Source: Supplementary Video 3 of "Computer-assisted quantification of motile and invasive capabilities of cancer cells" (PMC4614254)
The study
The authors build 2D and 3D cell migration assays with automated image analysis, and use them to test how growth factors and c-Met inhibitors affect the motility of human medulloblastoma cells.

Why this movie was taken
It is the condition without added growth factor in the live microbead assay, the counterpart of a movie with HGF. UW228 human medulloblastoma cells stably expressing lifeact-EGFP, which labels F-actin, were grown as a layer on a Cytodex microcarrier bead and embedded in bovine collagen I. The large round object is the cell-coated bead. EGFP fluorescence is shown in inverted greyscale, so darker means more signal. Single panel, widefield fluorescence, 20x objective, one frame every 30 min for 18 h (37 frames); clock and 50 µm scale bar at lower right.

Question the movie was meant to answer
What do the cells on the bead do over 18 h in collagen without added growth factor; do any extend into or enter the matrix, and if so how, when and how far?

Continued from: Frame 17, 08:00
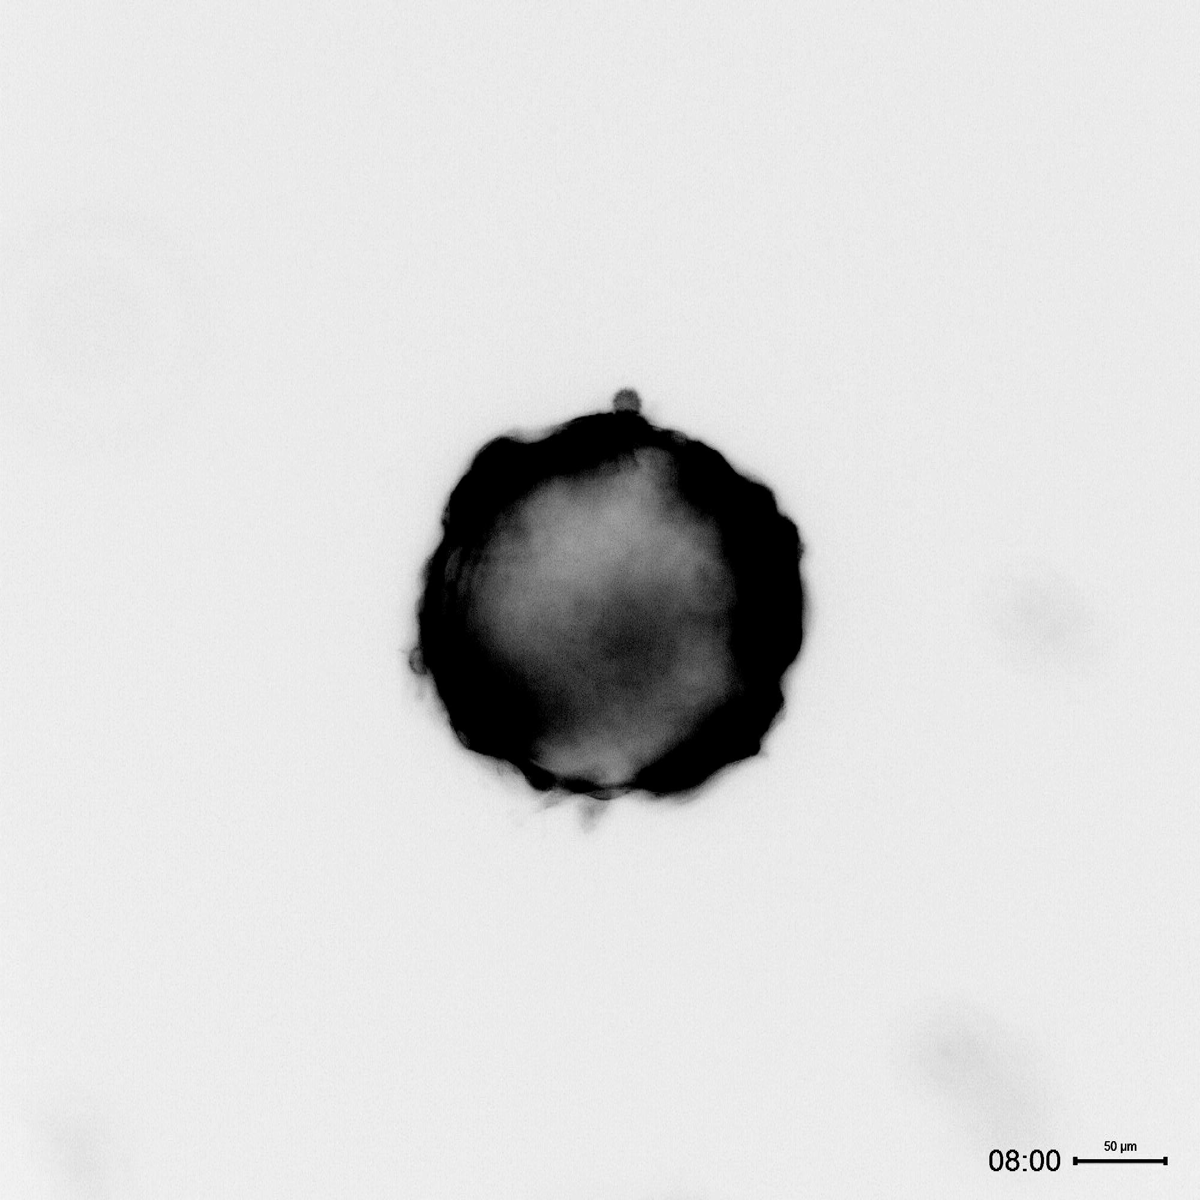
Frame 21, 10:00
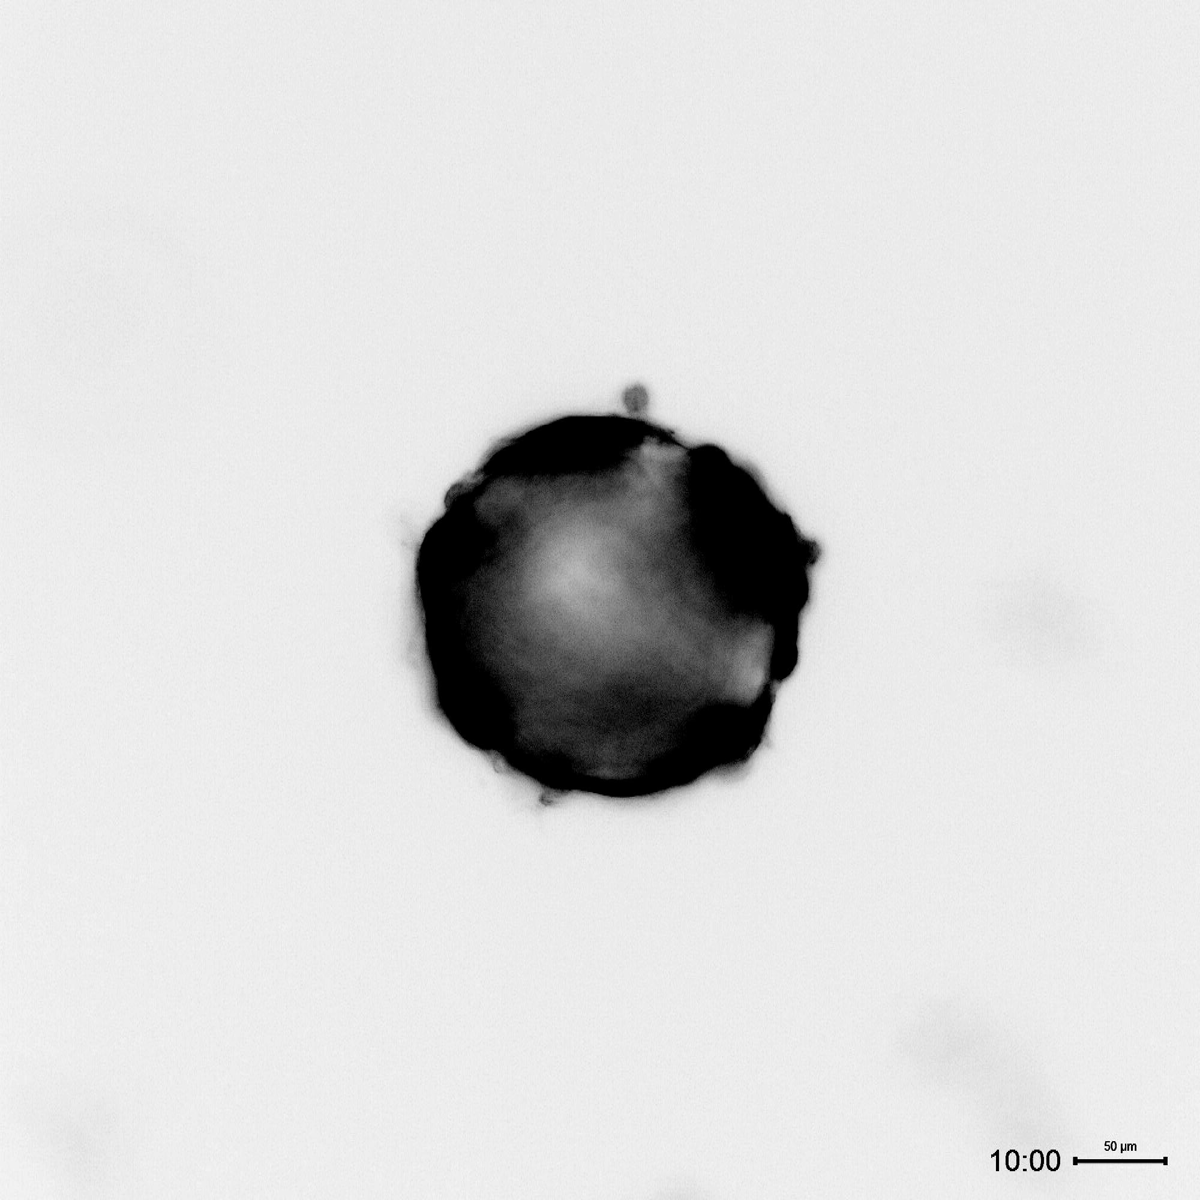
The medulloblastoma cells pull into denser groups on the bead while still failing to enter the collagen. A window opens inside the lower right rim at 08:30 and widens steadily to about 20 µm by 10:00, with a band of cells still bridging its outer edge. Another gap near the top is spanned by fine strands at 09:00 and 09:30. Neighbours are probably contracting apart, leaving actin-containing strands stretched between them, while crawling cells refill the formerly thin lower rim.

The top knob does not grow into an emerging cell body, which weakens that possibility. It becomes compact with branched wisps at 09:00, a dense ball about 11 µm across joined to the bead by a paler neck at 09:30, and a paler, swollen ball by 10:00, its tip roughly 19 µm out. The cell probably still cycles between branching and blebbing, but the narrower, paler neck revives fragment shedding as an alternative.

Elsewhere, the lower spikes give way to a short knob, and a small bump persists on the right margin from 09:00. These cells keep probing without advancing.

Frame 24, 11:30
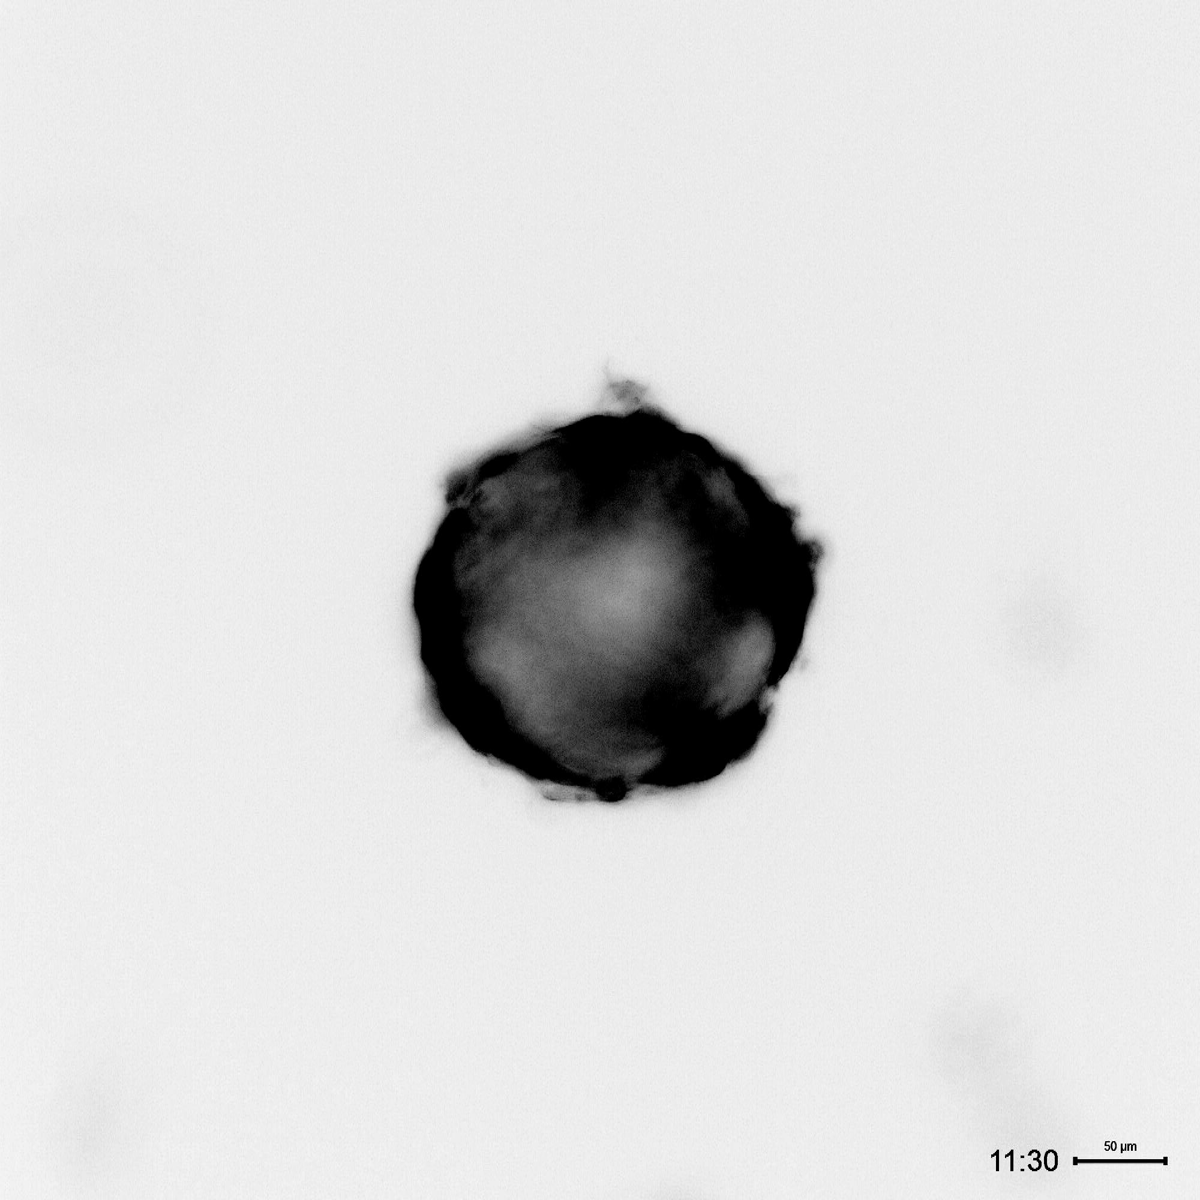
The medulloblastoma cells close one gap in their layer while another stays open, and the top protrusion resumes active probing. Its swollen ball sprouts short branches by 10:30, becomes an angular body with an outward spike by 11:00, and at 11:30 is a low, irregular sheet joined to the margin, with a hair-thin process reaching about 25 µm out. The neck is hard to see at 10:30, but this reshaping and broad reconnection weaken the shedding idea. Probably the cell switches from blebbing to actin-driven extension, perhaps gripping collagen fibres, though its main body does not follow.

The gap near the top opens through the rim at 10:30, then closes by 11:00 as the top mass shifts toward it, leaving thinner cover at the upper left. At the lower right, the window stays wide and the bridging band frays at its lower end into a thin looped link that still holds at 11:30, suggesting that tension is testing local adhesion. At the lower margin, a flat process lies along the bead beside a new compact knob: spreading or blebbing, not invasion.

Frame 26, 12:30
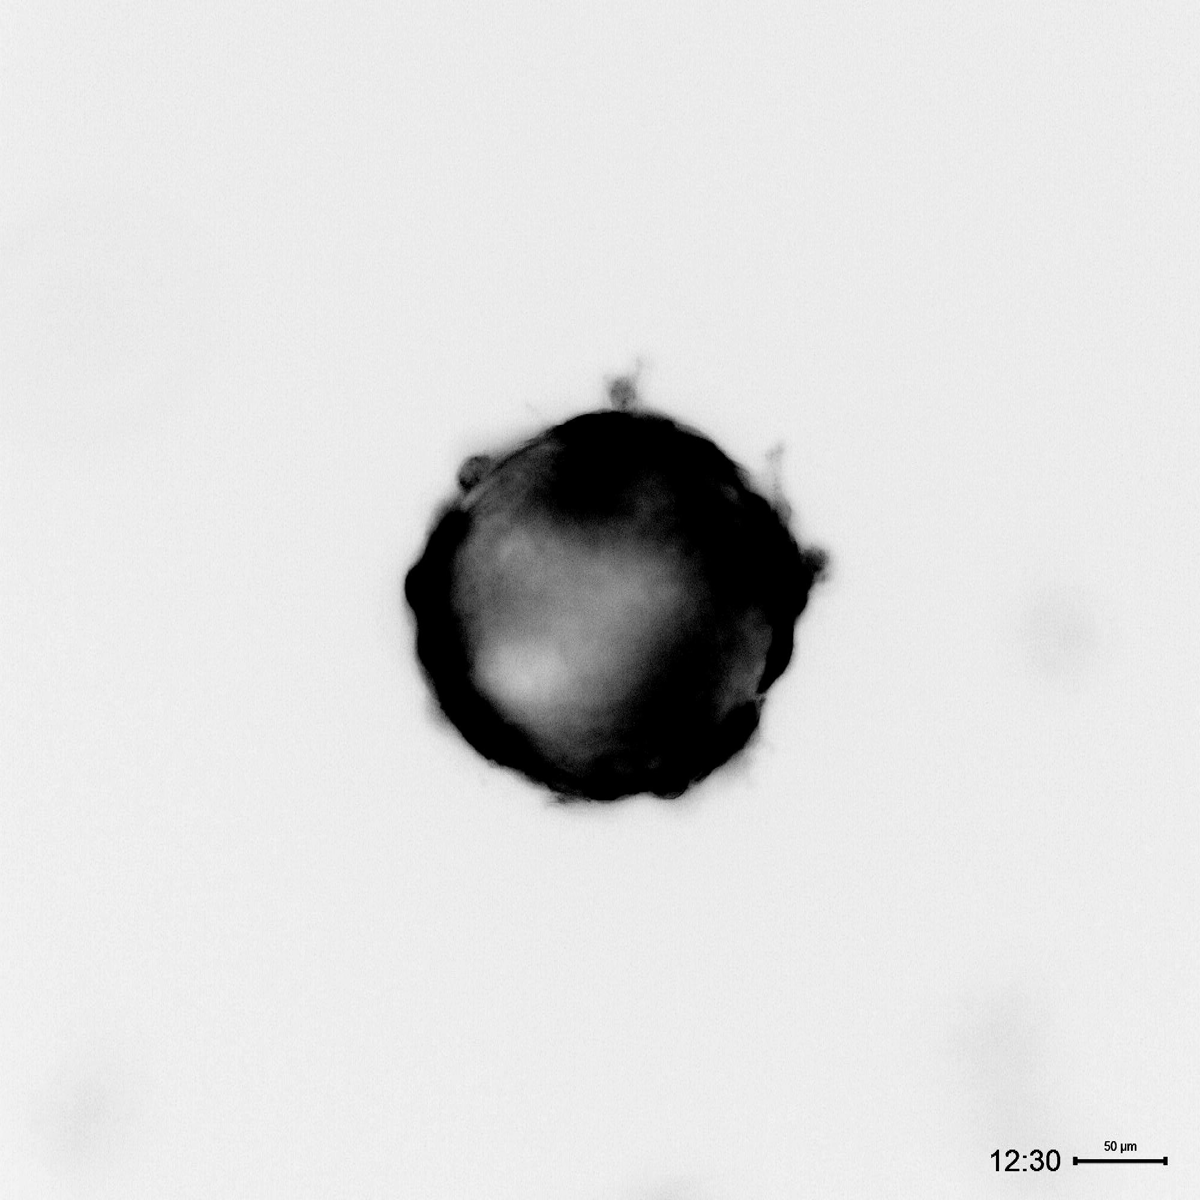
The medulloblastoma cells extend more probes but still do not enter the collagen. At the upper right, short wisps at 12:00 become a thin, beaded process about 30 µm long by 12:30. It runs obliquely, so its tip is only about 20 µm from the bead, probably because actin-driven extension is following collagen fibres. Just below it, the small bump on the right margin becomes a knobby, branched tuft.

At the top, the sheet narrows to a branched body by 12:00 and a ball with an outward wisp by 12:30, so the broad reconnection I noted did not last. Continued reshaping suggests living cytoplasm, but a severed fragment is possible. An irregular upper-left mass rounds into a ball about 16 µm across over a thin rim; it may be a cell losing adhesion, a large bleb or a cell rounding for division.

At the lower right, the frayed band gives way at 12:00, leaving a rim break crossed by fine strands. By 12:30 the break is narrower and the window has shrunk to roughly a third of its area, probably as neighbours respread, while the lower-left face thins.

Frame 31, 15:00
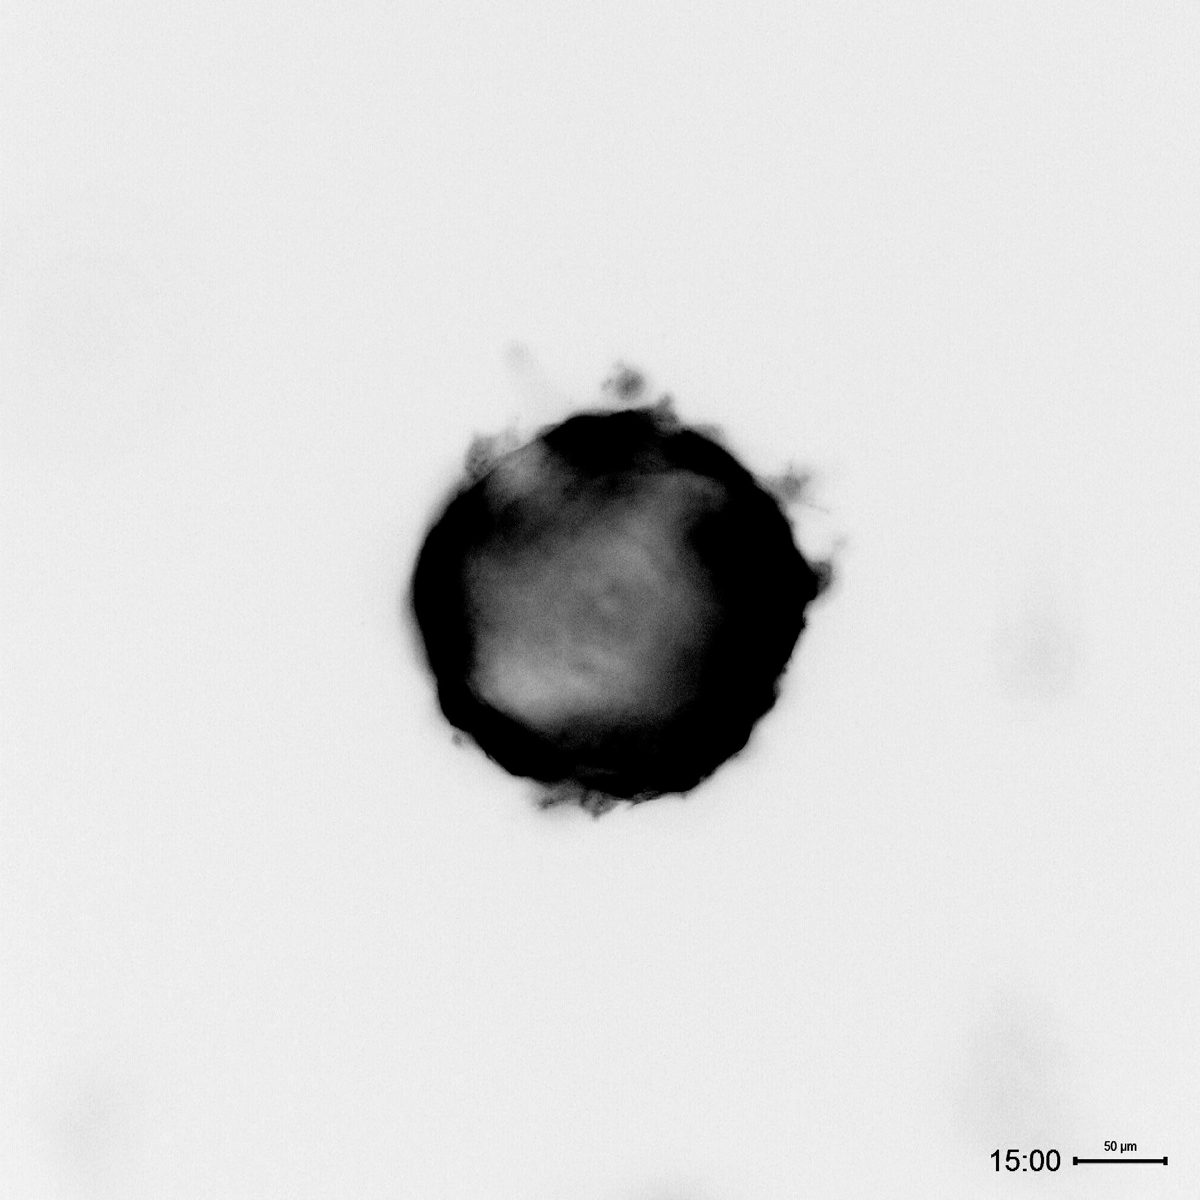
The medulloblastoma cells probe the collagen farther and from more sites, but no clearly attached cell body advances into it. At the upper right, a compact knob forms by 13:00 while a faint process still runs outward beside it; at 13:30 a pale, out-of-focus rod lies there, its broad outer end about 50 µm from the bead and its thin inner end barely traceable to the margin. By 14:00 only a pale patch within about 25 µm remains, so the extension was probably pulled back, or swung out of focus. A branched fan then reaches about 35 µm at 14:30 and collapses to a spiky tuft by 15:00. Actin-driven branching probably outruns adhesion to the fibres, so contraction wins. A blurred projection at the upper left reaches about 45 µm by 15:00, a small spike shows on the left margin at 13:30 and 14:00, and the right-hand knob sprouts a hair-thin process. A ragged fringe widens along the lower margin.

The top ball's wisp extends to nearly 40 µm at 13:00 and is lost by 13:30; the ball becomes two-lobed, rounds up, then turns irregular. No stalk is visible at 15:00, making a shed fragment or detached cell more plausible, though it moves no farther out. The upper-left ball becomes knobby without forming two clear daughters, which weakens my division suggestion and favours blebbing.

The lower-right window narrows to a slit and closes by 15:00, probably through respreading neighbours.

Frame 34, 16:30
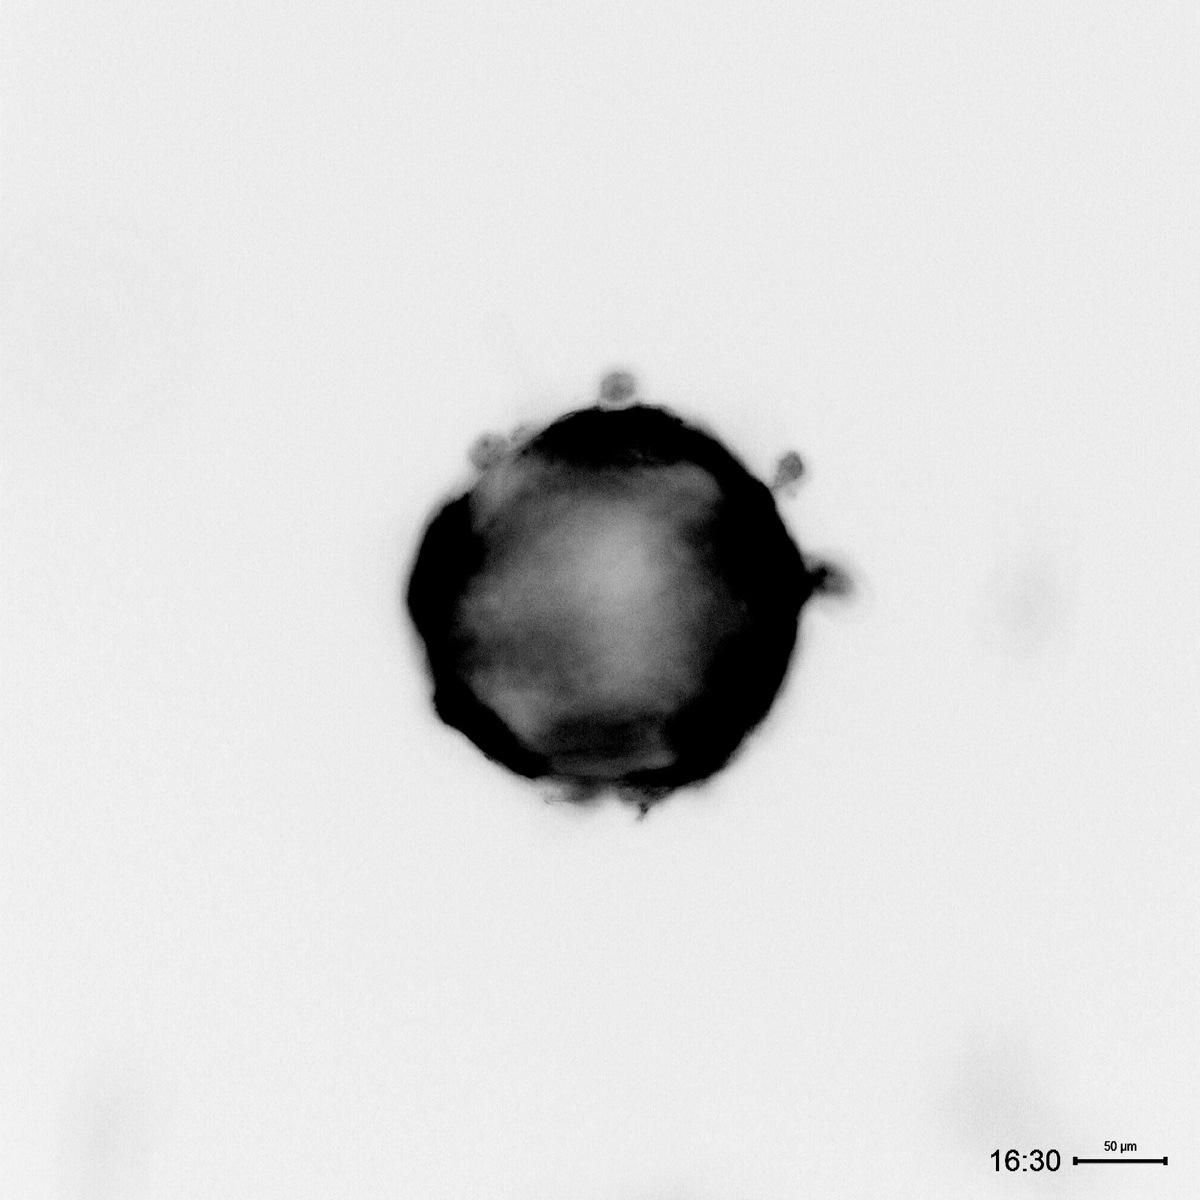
The medulloblastoma cells keep cycling between branching and rounding, and one protrusion now becomes more sustained. On the right margin, the knob lengthens at each step from 15:30 to a club about 28 µm out, with a thick, cone-shaped base. This probably reflects actin-driven extension under tension, and a cell body could be starting to follow, although none has clearly left.

At the upper right, the tuft becomes an antler-like process about 35 µm out at 16:00, then a ball on a short stalk by 16:30. The top ball sends out a new wisp at 15:30 before rounding against the margin, so the inert fragment I favoured is less plausible. The upper-left ball rounds too, probably through cortical contraction or bleb-like swelling.

The blurred upper-left projection appears to reach roughly 55 µm at 15:30, then almost disappears by 16:30, through retraction or loss of focus. The lower cell layer thins into streaks, consistent with cells pulling apart again.

